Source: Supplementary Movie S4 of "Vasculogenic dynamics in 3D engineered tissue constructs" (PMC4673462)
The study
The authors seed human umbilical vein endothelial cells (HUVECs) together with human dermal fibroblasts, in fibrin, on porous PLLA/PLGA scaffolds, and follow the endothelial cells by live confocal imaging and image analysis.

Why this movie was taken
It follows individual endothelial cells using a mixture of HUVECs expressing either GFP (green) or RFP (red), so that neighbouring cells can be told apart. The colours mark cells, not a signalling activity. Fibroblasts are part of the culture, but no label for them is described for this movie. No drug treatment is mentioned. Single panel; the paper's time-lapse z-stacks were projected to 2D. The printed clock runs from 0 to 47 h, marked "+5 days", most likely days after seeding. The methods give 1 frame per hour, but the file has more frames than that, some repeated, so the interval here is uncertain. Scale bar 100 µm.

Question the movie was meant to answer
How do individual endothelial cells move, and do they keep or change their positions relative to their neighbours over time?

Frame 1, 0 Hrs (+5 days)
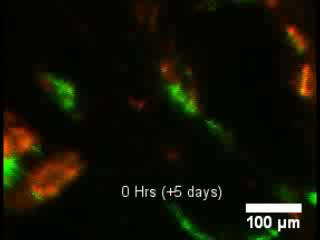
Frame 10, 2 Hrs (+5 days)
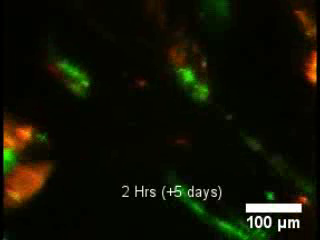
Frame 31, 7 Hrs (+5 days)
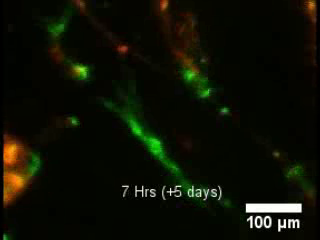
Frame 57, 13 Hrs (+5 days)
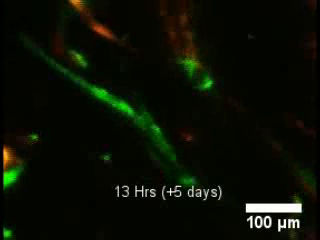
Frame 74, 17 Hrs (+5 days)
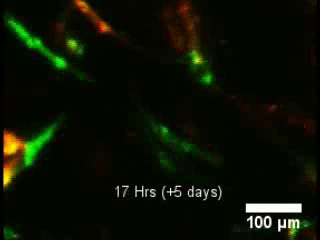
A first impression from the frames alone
A smooth, thin-walled mosaic dome forms around a dark interior and collapses a few hours before the sprout appears. Seen: between 6 and 9 h the edge group becomes a smooth convex dome, with roughly 50 µm inside the view. At 8-9 h a thin RFP rim, with a GFP cell capping the outer flank, encloses a clearly dark space. By 12-13 h the dome has withdrawn and lost its round outline, and the GFP cell begins its protrusion at 13-16 h. The notes describe a rounded mass and retreat, but not the rim around a dark space. Inference: this may be a blind-ended lumen or fluid-filled cyst with a two-label wall that emptied, with the former capping cell becoming the first leader. Known: endothelial cavities can expand under fluid pressure and collapse. Alternatives are cells wrapped round a scaffold strut, a gap between cells, or a dome moving out of the imaged depth or the field.

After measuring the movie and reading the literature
Brief hollow-looking cell cluster at the picture edge
A cluster of blood-vessel cells cut off by the picture edge shows a rim around a cell-sized dark patch, clear in one hourly image, and the apparent collapse before a sprout is the visible tip of a large, still-present cluster pulling back, not a bubble shown to empty.

The tests that would prove a lumen (z-sections, a dye, the cluster left of the crop) cannot be run, and those that could be run went against an emptying dome.

The movie follows mixed green and red endothelial cells while clusters turn into sprouts. The first reader saw a cluster at the left edge swell into a dome around a dark space, collapse, and send out a sprout led by the cell that had capped it.

Part of this is there, in one cluster. At 8 h a smooth rim, red above and green at the flank, surrounds a dark patch about 20 µm wide. But frames 36-39 are one image of 49, and the enclosed depth of 52 grey levels at 8 h is only 13 and 11 an hour either side. Such patches are not rare: 15 of 49 images of the same structure have one, and most images of S5 and S6 clusters. In fairness, 8 h is the only hit in the first 26 images.

The time course does not fit filling and emptying. Visible area falls at every step from 6 to 13 h, so the patch appears during a retreat already under way. The retreat is real local movement: the edge moves about 47 µm left while other landmarks hardly move. It is not shown to be a collapse. Fig. 2B.I shows this field at about 12 h with some 85-90 µm more on the left (measured by hand), and there the cluster is a thick bright mass with the green cell on its side. The movie cuts it off.

Nor is the capping cell shown to become the leader. At 9 h a dim green cap and a bright green body are both visible, and total green doubles as the bright body appears. The bright body forms the protrusion at 14-16 h. A bright green body also came and went at 3 and 6 h, so cells cross the crop edge or the imaged depth.

Across 4 other movies the full sequence occurs in none. One S6 cluster has a slit that fades while sprouts already grow; one S3 cluster with a two-colour rim has a sprout from the start.

Conclusion (inference, about 75%): a retreating, rearranging cluster with a cell-sized gap, or a dim or unlabelled cell, seen past a crop edge. A small lumen that closed stays possible (about 10%). The cause of the retreat is untested. The paper does not mention a hollow stage, but cluster shrinkage with sprouting is its own result, so nothing established is left as new.

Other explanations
1. Blind-ended lumen or cyst that empties (about 10%). For: rim around a dark space at 8 h, unique in the first 26 images. Against: no expansion first, one image, unseen left side, bright mass in the wider figure at 12 h.
2. Cells round a scaffold strut or pore edge (about 8%). For: macroporous scaffold; a paper on the same scaffold type excludes lumens over 35 µm as possible pore coverings. Against: this patch is smaller and does not persist.
3. Depth change moving cells in and out of the stack (about 7% as main cause; likely contributor). For: the bright GFP body comes and goes. Against: neighbours stay in view, and crossing the left crop explains it too.
4. Retracting earlier protrusion, compatible with the main reading. For: a bright speck moves back from x=87 (5 h) to 30 (14 h), about 104 µm, in the same direction. Against: the link between speck and cluster is barely above control lines at 8-9 h (15.9 vs 11-12; 12.7 vs 7) and not at 6-7 h, so no tether is established.
5. Capping cell becomes leader: not supported; cap and bright body are separately visible at 9 h. That they are parts of one cell is not strictly excluded.

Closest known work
Nearest, opened: PMC4673462, the source itself: cluster shrinkage with sprouting reported; what differs is only the one-image dark patch.
PMC4709933 (passages opened): same scaffold type and HUVEC:HNDF pair; clusters at day 4, lumens in sections, rounded structures over 35 µm treated as possible pore coverings; no live hollow-to-sprout sequence in those passages.
PMC8772844 (passages opened): review; endothelial monolayer on the surface of mixed spheroids, lumens by cord or cell hollowing; no emptying before sprouting in those passages.
PMC4610218 (not opened, abstract): zebrafish lumen modes.
Six searches gave no paper on collapse of an endothelial cyst before sprouting; they cover titles and abstracts only. Left as new: nothing that is established.

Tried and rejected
Field drift as the cause of the retreat: rejected after 2 h; a shared jump of about 10 px does occur between frames 5 and 6. Phase correlation on the group itself: unusable, the crop edge dominates. Core/rim brightness in S6: near 1 in two clusters, drifting in the third; hole size fluctuates too much for a collapse-versus-sprout test, though the method does detect the visible slit. Hole counts in S5/S6 use pixels, not µm, and whole boxes, so gaps between cells and sprouts count too. Speck-to-cluster thread: too weak to claim. Movies S1, S7-S10 not opened.

